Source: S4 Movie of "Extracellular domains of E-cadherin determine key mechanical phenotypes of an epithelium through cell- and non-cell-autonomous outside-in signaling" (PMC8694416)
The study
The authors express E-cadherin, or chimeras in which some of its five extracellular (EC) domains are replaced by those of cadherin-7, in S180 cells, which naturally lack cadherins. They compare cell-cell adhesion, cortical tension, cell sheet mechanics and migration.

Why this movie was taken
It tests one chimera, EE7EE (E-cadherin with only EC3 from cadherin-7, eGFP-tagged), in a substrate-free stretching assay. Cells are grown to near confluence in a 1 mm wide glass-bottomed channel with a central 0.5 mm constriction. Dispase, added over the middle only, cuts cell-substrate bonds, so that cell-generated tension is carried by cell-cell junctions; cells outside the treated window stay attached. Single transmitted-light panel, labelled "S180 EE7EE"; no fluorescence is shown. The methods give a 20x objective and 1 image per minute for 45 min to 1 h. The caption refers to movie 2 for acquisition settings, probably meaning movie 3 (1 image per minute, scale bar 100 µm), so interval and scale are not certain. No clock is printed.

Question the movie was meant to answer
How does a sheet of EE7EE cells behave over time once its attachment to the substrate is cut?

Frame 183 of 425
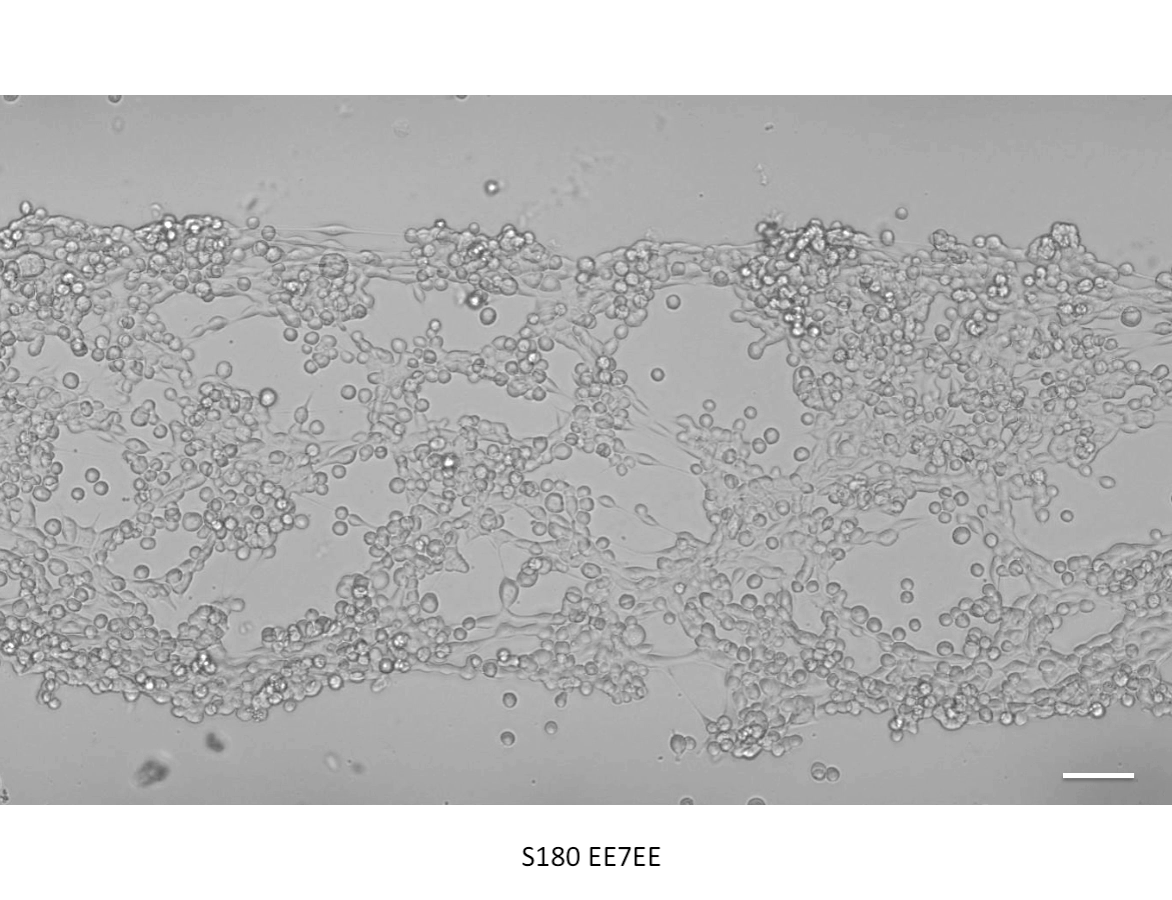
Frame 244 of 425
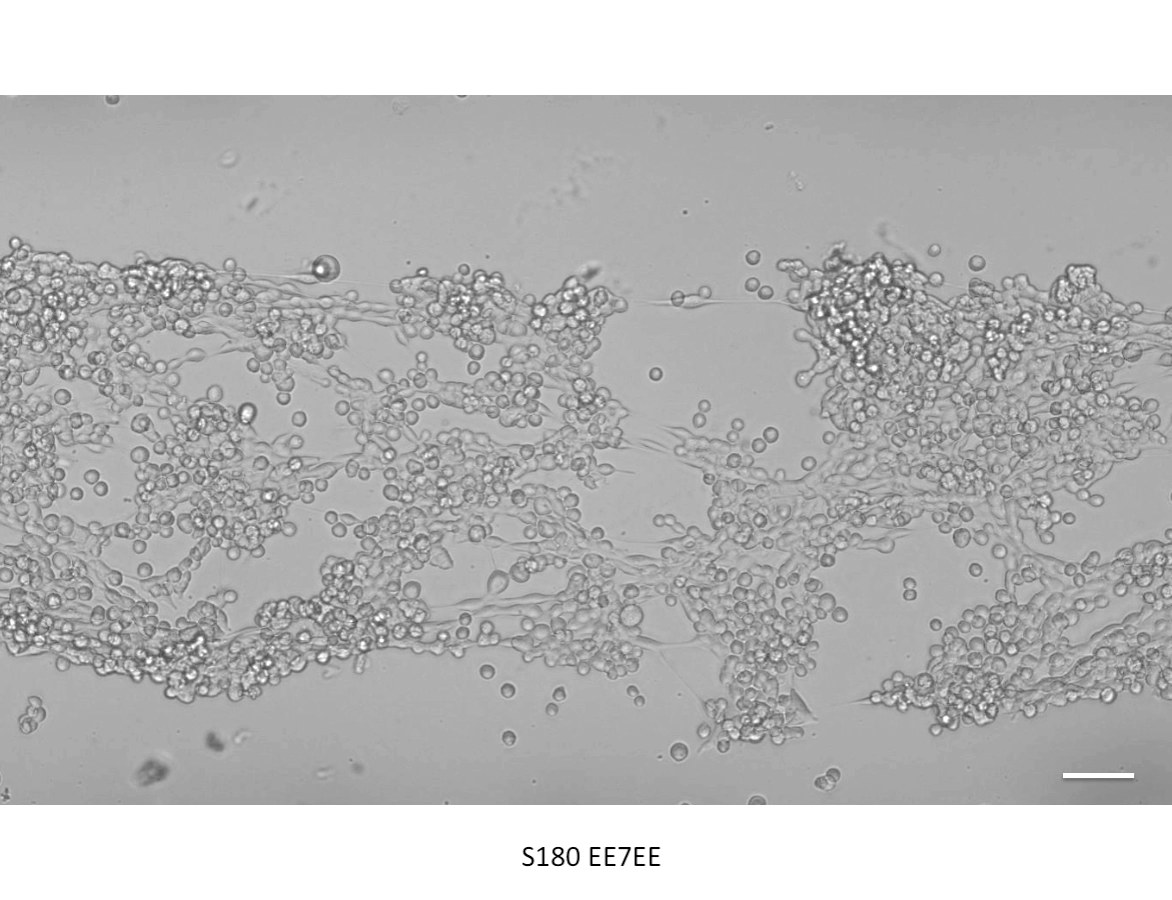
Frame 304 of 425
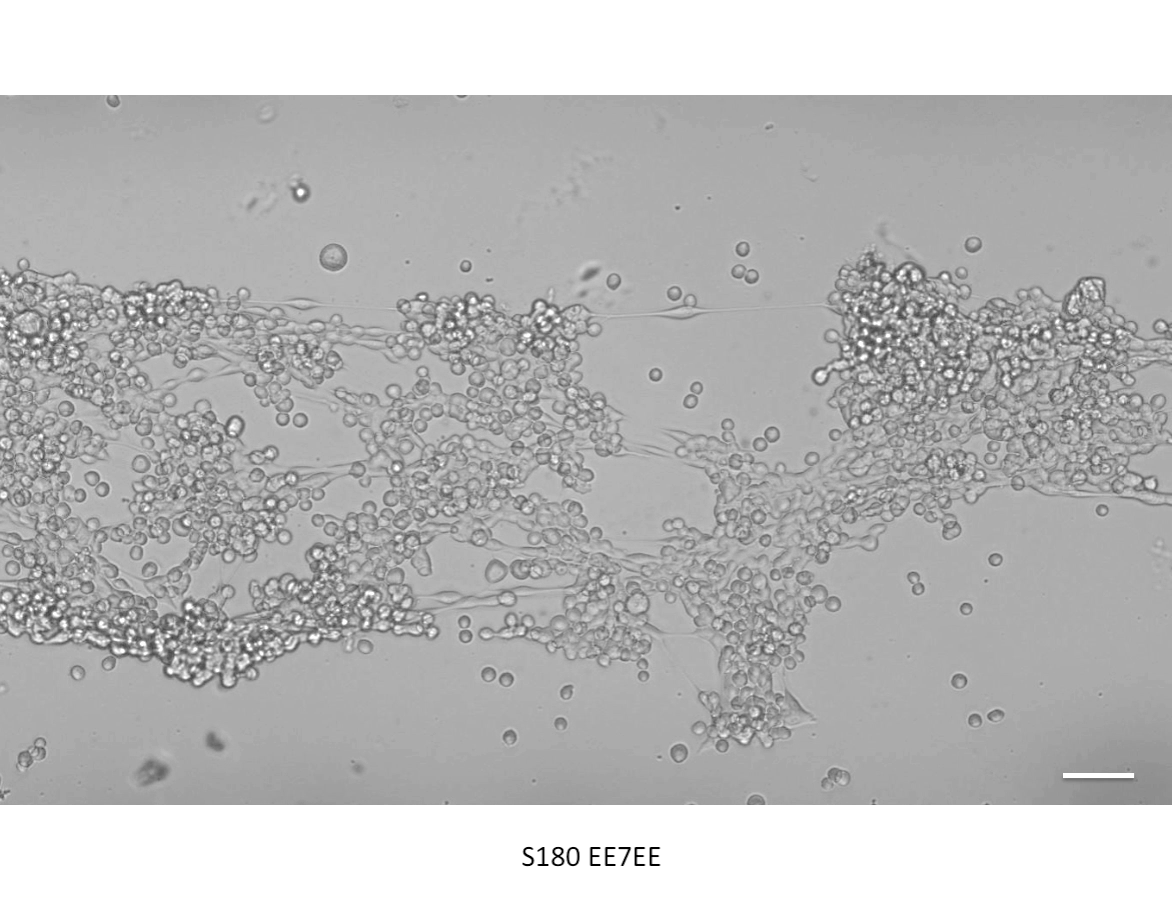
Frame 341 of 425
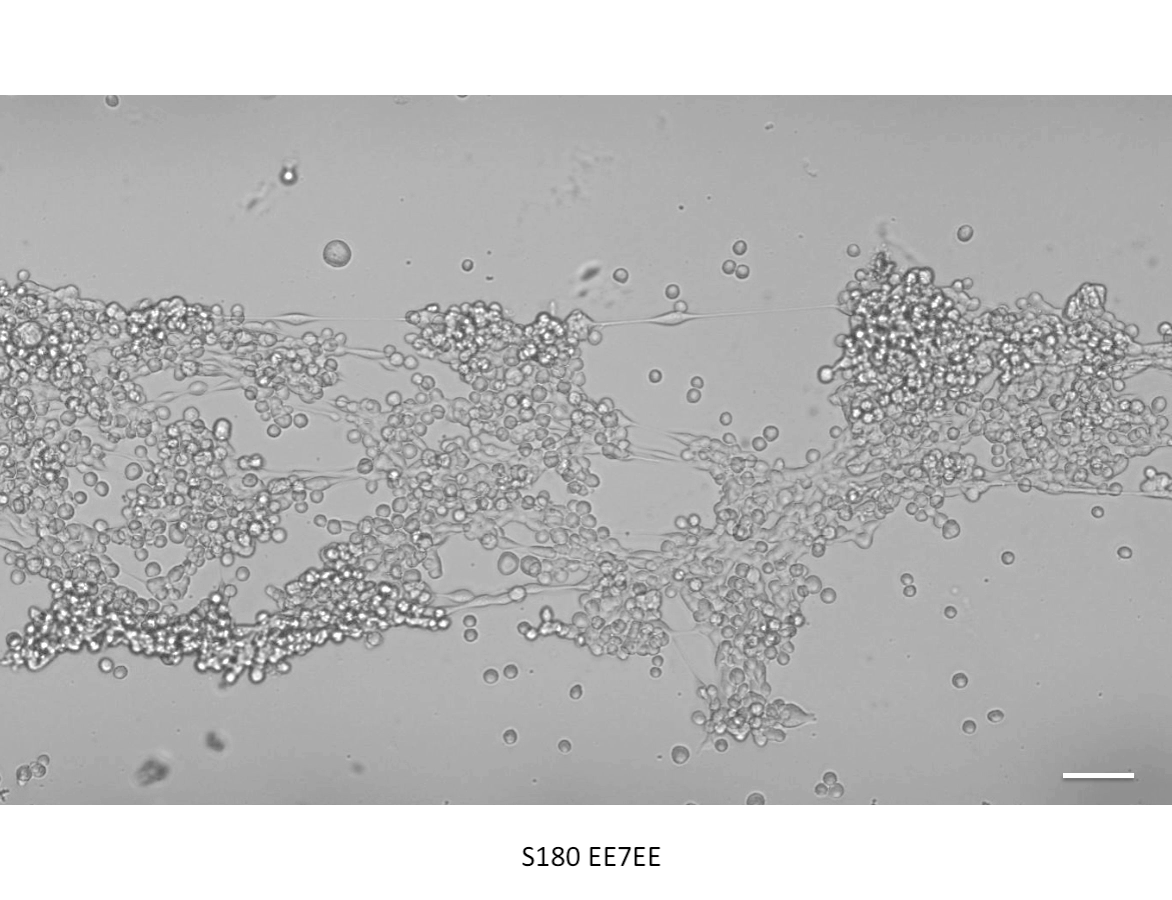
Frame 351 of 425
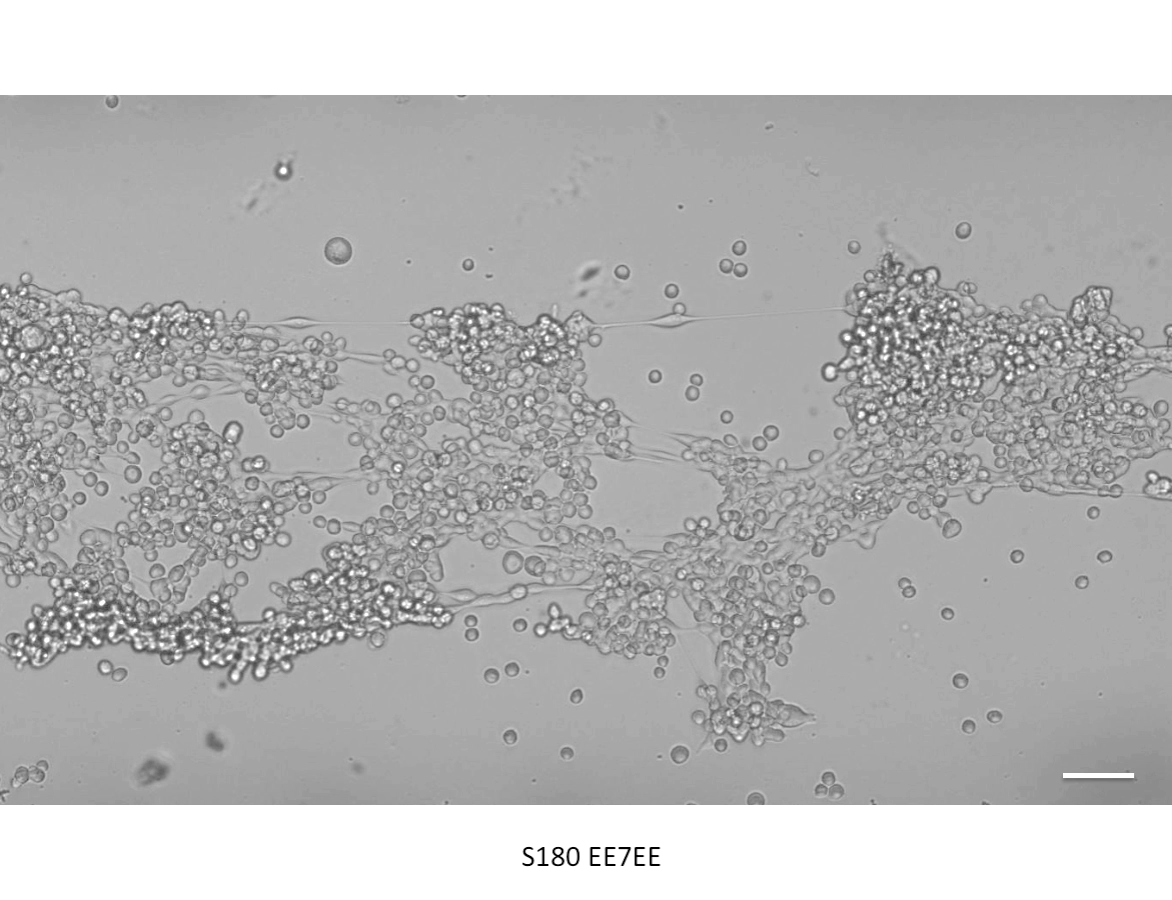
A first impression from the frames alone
The torn lower band waits, then runs, then stops: a stick-slip release rather than simple elastic recoil. Seen: after the lower rim parts (by about frame 207 to 218), the free tip hardly moves through about frame 254. It then slides out along the channel in growing steps over the next three recorded images (266, 278, 291) and sits almost still at the field edge by frame 303. Established: a freely retracting viscoelastic strip should move fastest immediately after it is cut and then slow. Inference: the delayed, accelerating run suggests that something still held the band, such as residual matrix bonds or the spindle cells linking it to the layer above, and gave way progressively. Tear timing would then not measure junction strength, because substrate release sets when stored tension is spent. A later external pull from cells outside the field is an alternative.

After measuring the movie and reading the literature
A torn cell band recoils in two steps
In one torn strip of cells, a small recoil faded while a thin cell thread still ran from its tip, and the large recoil came in the same one-image interval in which the thread vanished, so the thread may have been holding it, but this was seen once and the cause is untested.

What this movie cannot test is cause: whether a thread broke and freed the band, or a pull on the band broke the thread. Both fall within one interval, in one event.

Cutting a cell sheet from its glass shifts its tension onto cell-cell links. The first reader saw the lower rim tear, wait, run in growing steps, then stop, and suspected something still held it.

The slow-then-fast motion is real; its described shape is not. Each recorded image is repeated about twelve times. Frames 291 and 303 are the same image, so the 'stop' is a repeat. Frames 278 and 291 skip one image, which exaggerates the 'growing steps'. Image by image, the tip recoils 23 px as the rim parts, then 9, about 6 and about 4: a fading recoil, not a wait. It then moves 43, 103, 88 and about 45 px, while debris on the glass barely moves.

Between the two recoils a thin thread runs from the tip towards a spindle cell on the lagging clump. It is present in 4 of 4 slow images and absent once the run begins, although its far end is already within background in the last of them. In the interval in which it disappears, the lagging clump steps back about 3 px. Steps of that size occur in 2 of 25 intervals. Band motion is then largest at the tip, as release there would give. Next, the layer above is dragged 15 px and springs back 11 px as its link to the band parts; that link did carry load.

Other tears speak against a general rule. Of three rim tears in this movie, one shows a delayed run. In the upper rim the two sides jumped apart by about 20 px at once and then slowed, although one spindle cell still bridged them. The lower-left tear shows no delayed run. In two other movies opened, one sheet (77EEE) tears through; its edge moves most early, but later steps are irregular. The others do not tear in the frames viewed.

I put stepwise release through cell links at about 50%, a pull or detachment off field at about 30%, and residual matrix bonds at about 15%. True acceleration and the first reader's stick-slip are not shown.

The paper names tethers in EE7EE sheets, and its only figure of this assay does not picture EE7EE. The nearest opened paper shows single neutrophils jumping when a tether breaks. What is left as new is one possible case in a torn sheet. Faster imaging with a membrane marker, or cutting a thread by laser, would decide it.

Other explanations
1. Pull or late matrix release off field on the right, which then snapped the thread (about 30%). For: nearly uniform translation in 256->267; the field-edge part already moves 11 px in 244->256, against 4 before; a thread snapped this way also lets the lagging clump step back. Against: tip-first gradient in 244->256.

2. Residual matrix bonds under the band giving way (about 15% as main cause). For: single cells stay on the glass where the band passed; the clump turns refractile at 256. Against: all tracked band regions crept past fixed debris before the run. No adhesion imaging, so not excluded.

3. Drift or flow as cause of the run (under 3%). Against: fixed debris; loose cells move at most about 20 px while the band moves about 100. Frame repetition does explain the 'stop', and skipped images exaggerate the 'growing steps'.

4. Plain recoil from one complete cut (about 2-5%). Against: two speed peaks, +23 fading to +4, then +43 and +103. 77EEE is only a loose comparison: after its snap the steps are 23, 15, 11, 8, 10, 2, 3, 11, 1, 0, 0, 15 px, broadly slowing but not monotonic, at irregular playback spacing.

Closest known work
Nearest: PMC4928115 (opened). Rolling neutrophils jump forward when one membrane tether breaks (1.7 times more displacement in the first frame, n=22), so the tether bears load. Same logic; differs in single cells under flow tethered to a P-selectin surface. Left as new: one possible case in a torn cell sheet under its own tension.
PMC8694416 (source, opened): same movie; tethers named, tear dynamics not measured.
PMC11525174 (opened in passages): rupture of suspended epithelial monolayers under applied stretch, cracks mostly from free edges; the passages read give no stepwise recoil after thread loss.
PMC3599259 (search result only): suspended keratinocyte sheets contract.

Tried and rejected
- Claim that the clump's recoil is unique and largest beside the thread: rejected. On a denser grid both sides move about 3 px, and 2 of 25 intervals reach that size.
- General claim that bridges hold back tension after tears: rejected, 1 of 3 tears and one against.
- 77EEE as a clean monotonic control: rejected, its later steps are irregular and playback spacing uneven.
- Texture-mask tip finding failed; small-search templates lost lock in 256->279 (scores about 0.3). A larger search gave 103 px (0.76) and 88 px (0.87), but some points matched poorly (0.31-0.46), two with smaller shifts (4 and 24-28 px), and were not used.
- Thread contrast at x 826-848 in 244 is inside the null range.
- Upper-link failure as cause of peak speed: rejected, the band's step falls after it parts.
- Seven literature searches found no cell-sheet precedent; open papers only.

